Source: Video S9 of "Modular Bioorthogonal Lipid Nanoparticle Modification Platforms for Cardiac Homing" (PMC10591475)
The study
The authors build a two-part protein coat that is added to lipid nanoparticles (LNPs) after they are made, and test in cultured cells and in zebrafish whether it can direct them to fibronectin-rich heart tissue. One part, SpyCatcher fused to supercharged GFP with a polymer surfactant, anchors in the lipid membrane. The other carries SpyTag and mCherry, with or without the fibronectin-binding protein CshA. SpyCatcher and SpyTag join the two parts covalently.

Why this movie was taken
It shows the control coat without CshA (1:3-LNPs) in an artery. About 2 nL (roughly 3 million LNPs) was microinjected into the duct of Cuvier of a larval zebrafish two days after fertilization. The dorsal aorta was then imaged live on a confocal laser scanning microscope, in a single panel. Green is GFP (anchor part); red is mCherry (SpyTag part). The heart and caudal vein plexus were filmed separately. The printed clock runs from 0 to 30.30 s; scale bar 10 µm. Fish strain and delay after injection are not stated.

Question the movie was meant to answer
What green and red signal is seen in the dorsal aorta after injection of LNPs with the control coat, and how does it behave over time?

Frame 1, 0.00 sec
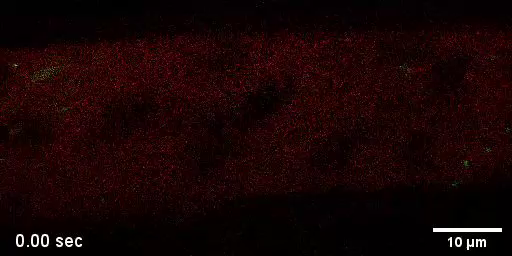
The dorsal aorta is the trunk's main artery, a tube of thin endothelium carrying plasma and nucleated red cells tailward in pulses set by the heartbeat. Particles injected into the duct of Cuvier, a vein emptying into the heart, are pumped through the heart and into this vessel. There they can stay in circulation, stick to endothelium or be taken up by cells. This coat lacks CshA, so the test is how it behaves without its fibronectin-binding part.

The plasma already carries the coat's mCherry part: a diffuse, grainy signal fills a lumen a little over 20 µm wide and ends at the vessel edges, with no brighter lining to suggest wall accumulation and little signal outside. Single LNPs are too small to resolve, so this haze could be dispersed particles, mCherry protein not bound to them, or both. Several dark, blurred patches within it are probably unlabelled blood cells displacing plasma.

The GFP anchor is far sparser, appearing as a few specks and one elongated patch near a wall where mCherry may overlap. These could be LNP clusters or particles on cells. Weak GFP may reflect detection as much as quantity, and one frame cannot separate drifting from attached particles.

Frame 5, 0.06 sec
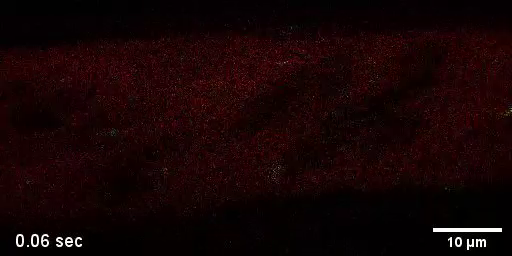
Flow has replaced much of what was in the aorta within 0.06 s, while the vessel itself held still. The dark gaps, probably unlabelled blood cells, lie in a new arrangement, some stretched into slanted streaks as expected when cells move during a scan. In other work, aortic blood at this age travels at roughly a millimetre per second, so cells could cross most of this 75 µm field between these frames. I therefore can't match individual cells or read the flow direction.

The elongated GFP patch near the wall is gone, and faint specks now appear elsewhere in the lumen. That favours clusters or labelled cells carried in the blood over particles firmly stuck to endothelium, although a brief contact or a move out of focus would look similar.

The mCherry part still fills the plasma between the cells, with no lining at the wall. It looks slightly dimmer, but two frames can't distinguish loss from fluctuation.

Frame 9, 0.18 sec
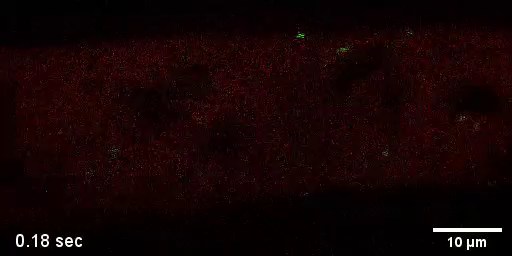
Blood continues to sweep particles and cells through the aorta, and no GFP-anchor speck stays in place across this 0.12 s. A compact, brighter GFP spot appears at the wall at 0.12 s. By 0.18 s that site is empty, but a similar spot lies about 17 µm along the same wall, with a second just inside the lumen. If the wall spots are one object, it moves at roughly 0.3 mm/s, plausible for the slower flow beside endothelium, but they could be different clusters. Either way, sustained adhesion is not evident.

The dark gaps, probably blood cells, are again rearranged, and some look more compact than the earlier slanted streaks. Slower flow between heartbeats could explain this, since a beat at this age typically lasts about 0.3–0.5 s, but different cells or orientations could too.

Plasma mCherry brightens at 0.12 s, then dims, so the earlier slight dimming was probably fluctuation rather than clearance. Its wall still shows no mCherry lining.

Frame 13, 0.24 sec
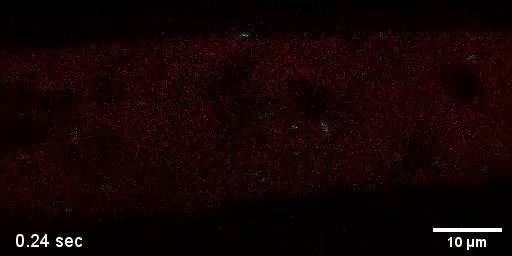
Flow now seems slow enough to follow cells tentatively, and it is faster toward the middle of the aorta than beside the endothelium. One dark gap, probably a blood cell, reappears about 24 µm along the lumen with two grainy specks still next to it. A gap nearer the wall advances about 19 µm, and the compact GFP spot at that wall only about 8 µm. All three shifts are in the same direction, presumably tailward in an artery. If the matches hold, the speeds are about 0.4, 0.3 and 0.13 mm/s, the gradient expected when viscous drag slows fluid at the wall. Mid-lumen speed below 1 mm/s fits the slower phase between beats.

The GFP spot is therefore probably a cluster carried or rolling along the wall, not one held there, though a different cluster passing could look similar. The specks keeping pace with the cell could be attached to it or simply carried in the same plasma. mCherry still fills the plasma without lining the endothelium.

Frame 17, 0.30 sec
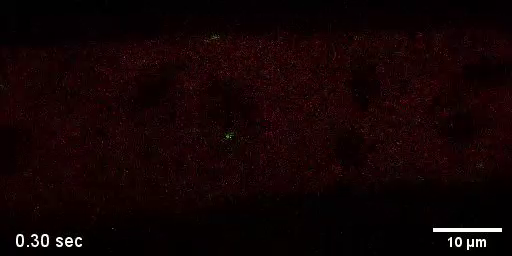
The aortic flow is probably still slowing, as expected late between heartbeats. Three dark gaps, probably blood cells, shift together by about 12–14 µm in 0.06 s, keeping roughly the same spacing. That is about 0.2 mm/s, down from 0.3–0.4 mm/s. The GFP spot at the wall appears to advance only about 4 µm in the same direction (0.07 mm/s), also about half its earlier speed. That parallel slowing suggests the spot is driven by the local flow, though brief, weak contacts with endothelium could also slow it. It is fainter now, so it may be leaving focus or be a different cluster.

One GFP spot remains beside the mid-lumen cell that had two specks near it. The other may have left the focal plane, so attachment is still unproven; in slow flow, free particles would keep pace too.

Plasma mCherry has dimmed step by step since 0.12 s, as flow slowed, and is now the lowest so far, about a quarter below its starting level. The dimming may follow the beat, but one beat cannot separate that from loss. It still forms no wall lining.

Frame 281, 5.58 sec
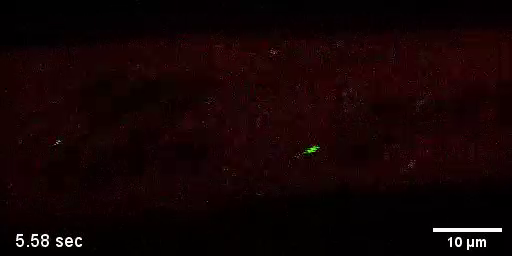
The coat is still circulating about 5 s and many heartbeats later, with no sign of GFP or mCherry building up on the endothelium. Plasma mCherry brightens and dims with each beat, about every 0.3 s. It was lowest as flow slowed 0.06 s ago and is recovering now as flow quickens, so these dips are not clearance.

The main event of this interval was a cell-sized GFP-filled body in mid-lumen at 3.12 s, drawn out to about 15 by 5 µm along the slant of the dark gaps. A blood cell that bound or engulfed LNPs would explain it, but it showed no matching mCherry excess, so a large anchor aggregate, or an autofluorescent or transgenic cell, remains possible. It was still about 50 µm from the downstream end of the field and gone 0.06 s later, so fast-phase flow probably exceeds 0.8 mm/s unless it left focus.

The dark gaps, probably blood cells, were compact 0.06–0.18 s ago and are slanted and smeared again now, as they were about 0.3 s ago, supporting pulsatile flow. A bright GFP streak in the lumen shares that slant, as a moving cluster would. Fainter specks beside the opposite wall disappeared and the earlier wall site is empty. This favours passing material over lasting adhesion, though fainter bound LNPs could go undetected.

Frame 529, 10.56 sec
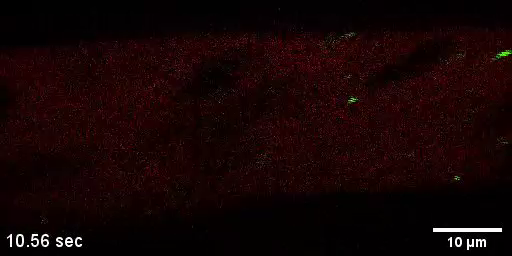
The coat is still circulating at about 10.5 s, with no build-up on the endothelium. Plasma mCherry is brighter than at 5.58 s, as expected in the quick part of the beat, and still forms no wall lining. Blood cells, the probable dark gaps, were compact about 0.1–0.2 s ago and are slanted again now, so pulsatile flow continues at roughly 0.3 s per beat.

Some GFP anchor appears to travel on the surface of circulating cells. Near 6.1 s a bright elongated patch on the edge of a dark gap kept its place there while both moved about 17 µm in 0.06 s. Within this last beat another patch several micrometres long capped a dark gap, and 0.06 s later a similar patch bordered a gap about 19 µm along the aorta. If they match, each pair travelled together at about 0.3 mm/s. LNPs stuck to or taken up by a circulating cell would explain this; a cluster carried alongside, or an autofluorescent cell, remains possible.

The GFP specks near both walls now were not at those sites 0.06 s earlier, so lasting adhesion is still not evident.

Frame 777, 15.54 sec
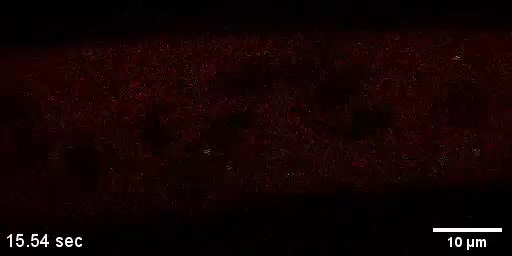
The coat without CshA is still circulating at about 15.5 s, with neither part building up on the endothelium. Plasma mCherry is dimmer at this instant but was clearly brighter 0.12 s ago, and its fall follows the slowing flow, so this is not evidence of clearance.

The heartbeat still sets the flow. As the previous pulse faded, three dark gaps, probably blood cells, kept their arrangement while moving about 22–25 µm, then about 11 µm, in successive 0.06 s steps. That slowing from roughly 0.4 to 0.2 mm/s repeats the first beat's. The next pulse then slanted and smeared the cells, and they are compact again now as it fades.

A bright GFP streak bordered one smeared gap about 0.2 s ago, again consistent with LNPs on a circulating cell, though it vanished too quickly to track. Small mCherry-rich patches with little GFP also appeared beside gaps, possibly coat protein on cells, or clusters whose GFP is poorly detected. GFP spots at either wall were gone within 0.06 s, so sustained adhesion remains unsupported.

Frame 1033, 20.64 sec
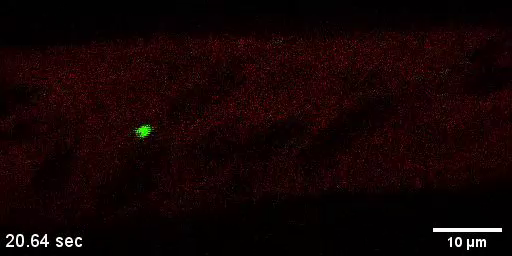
The control coat is still circulating at about 20.6 s, with no lining of either part on the endothelium. Plasma mCherry is mid-range, below the level 0.3 s ago. Blood cells, the probable slanted gaps, are smeared again by fast flow after looking more compact 0.1–0.2 s ago.

The interval's main event is GFP in or on circulating cells. At 17.04 s a GFP-filled body about 9 by 5.5 µm passed in one frame. At 17.34–17.46 s a patch about 7 µm long capped a dark gap and moved with it about 19, then 9 µm in successive 0.06 s steps, slowing as the flow does. LNPs bound to or inside cells would explain both, but aggregates or autofluorescent cells are not excluded.

Now a compact, bright GFP object about 2–2.5 µm across is in the lumen, where nothing similar was present 0.06 s ago, probably an LNP cluster or particles on a cell, carried in by flow. It shows no matching mCherry excess, although the covalent join should bring both parts together. Unjoined anchor aggregates, cleaved mCherry or poor detection beside strong GFP could explain this.

Faint GFP appeared twice, 0.24 s apart, at nearly the same wall site but is absent now. Unrelated spots pass often enough for this to be coincidence.

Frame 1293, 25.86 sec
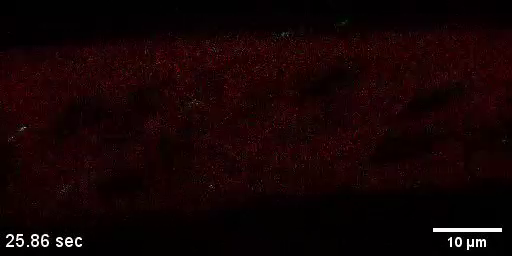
The control coat is still in circulation at about 25.9 s, with neither part building up on the endothelium. Plasma mCherry is slightly dimmer than 0.06 s ago, a change within one beat that does not show clearance.

This last beat again shows GFP anchor travelling with a cell. A bright cap on one dark gap, probably a blood cell, kept its place there for 0.12 s while the pair moved about 26, then 12 µm (roughly 0.4, then 0.2 mm/s). LNPs bound to or inside the cell would explain this; a cluster in the same stream or an autofluorescent cell remains possible. Other bright patches several micrometres long, some edging dark gaps, passed earlier in the interval, so such events are recurrent.

Several other GFP spots moved the same way, slower near both walls (7–9 µm in the last step, against about 14 µm farther in). This strengthens the case for carriage by sheared flow, not adhesion. Flow then quickened, smearing the cells. Faint GFP at and just outside the vessel edge now was absent 0.06 s ago, so retention is unproven.

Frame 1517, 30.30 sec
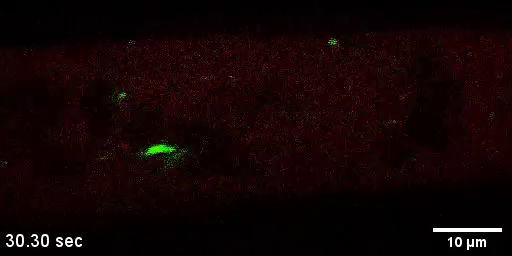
The control coat is still circulating at 30.3 s, and the last beat shows the clearest sign of GFP in a circulating cell. A GFP-filled body roughly 9 by 13 µm, with a brighter region inside and a compact spot at its edge, moved about 19, then 23 µm in successive 0.06 s steps (0.3–0.4 mm/s). A similar elongated body crossed at 26.40 s, and an arch of GFP about 5 µm wide outlined a paler centre at 28.02 s. Size and diffuse signal suggest a blood cell, possibly a phagocyte, that took up or bound LNPs. With no matching mCherry excess and an unstated strain, a transgenic or autofluorescent cell remains possible.

Flow then quickened and slowed again. A bright GFP cluster beside a dark gap, probably a blood cell, has now moved about 17 µm with it in 0.06 s. Its core briefly showed mCherry overlap, consistent with joined coat parts.

The GFP spot near the wall sits where another was 0.24 s ago, but it had just travelled there about 10 µm, so reappearance at one site need not mean binding. Plasma mCherry is dim now but was brighter 0.18 s ago. Averaged over whole beats it has fallen about 9% in 30 s, through bleaching, slow clearance or focus drift. No accumulation on endothelium is evident, though sparse, faint bound LNPs could be missed.

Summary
The heart drives blood through the dorsal aorta in pulses, carrying plasma, cells and injected coat material past the endothelium. Dark gaps, probably unlabelled blood cells, change from compact to slanted about every 0.31 s as flow quickens, a heart rate near 196 beats/min. In slower phases mid-lumen flow falls from about 0.4 to 0.2 mm/s, while GFP spots beside the wall mostly move at 0.05–0.1 mm/s, as expected for sheared flow. Fast-phase flow probably exceeds 0.8 mm/s, in line with published peaks of about 1.7–2.7 mm/s at this age (PMC9251365).

Plasma mCherry fills the lumen from 0.00 to 30.30 s. It swings by about 20% with each beat, lowest as fast flow begins, and brightens first at the upstream end, as if fresh plasma replaces plasma dimmed by scanning. Averaged over beats it falls about 9% in 30 s, from bleaching, clearance or focus drift.

The GFP anchor appears as sparse, passing objects: small spots, patches capping dark gaps (near 6.1, 17.4 and 25.7 s), and GFP-filled, cell-sized bodies at 3.12, 17.04, 26.40 and 29.94–30.06 s. Neither coat part visibly accumulates on the endothelium.

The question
After injection of the control coat, mCherry is diffuse throughout the aortic plasma and persists for 30 s with a slight decline, while GFP appears mainly as scattered spots and occasional bright bodies that move with the blood. Visible GFP near either wall returned to the same site about as rarely as chance predicts over 0.06–1.2 s. The same test found abundant retained GFP in a companion heart movie (Video S8), so lasting adhesion of visible GFP objects would probably have been detected here. The kymograph agrees, showing only brief crossings, but its line does not reach either wall.

The movie answers the question clearly for visible circulation and partly for LNP behaviour. Single LNPs are unresolved, mCherry could be unbound, and faint adhesion could be missed. Without the CshA coat beside it, the movie cannot show what CshA changes.

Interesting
1. Some GFP seems to travel with cells, most convincingly at 17.34–17.46, 25.62–25.74 and 29.94–30.06 s. Blood cells, possibly phagocytes, may bind or engulf LNPs; in other work, blood-resident macrophages engulf cationic liposomes in zebrafish embryos (PMC7371701). Confidence is moderate for cell association and low for uptake. Image macrophage, neutrophil and red-cell reporter fish with labelled LNP lipid, including uninjected siblings to measure autofluorescence.

2. The two coat parts look different: mCherry is mostly diffuse, most bright GFP objects have no mCherry excess (about one in eleven clearly does, as at 30.24 s), and some mCherry-rich spots carry little GFP, as at 26.52 s. Excess or detached mCherry, anchor aggregates or unequal detection could explain this. The mismatch is clear, its cause is not. Label the lipid in a third colour, inject each part alone, and check joining in recovered plasma by gel and fluorescence correlation.

3. Near-wall GFP spots move slowly and may touch endothelium briefly. Sheared flow alone may explain their speed, so confidence in contact is low. Compare them with inert beads at matched wall distances using faster imaging and an endothelial reporter, then stop the heart reversibly to reveal any bound particles.

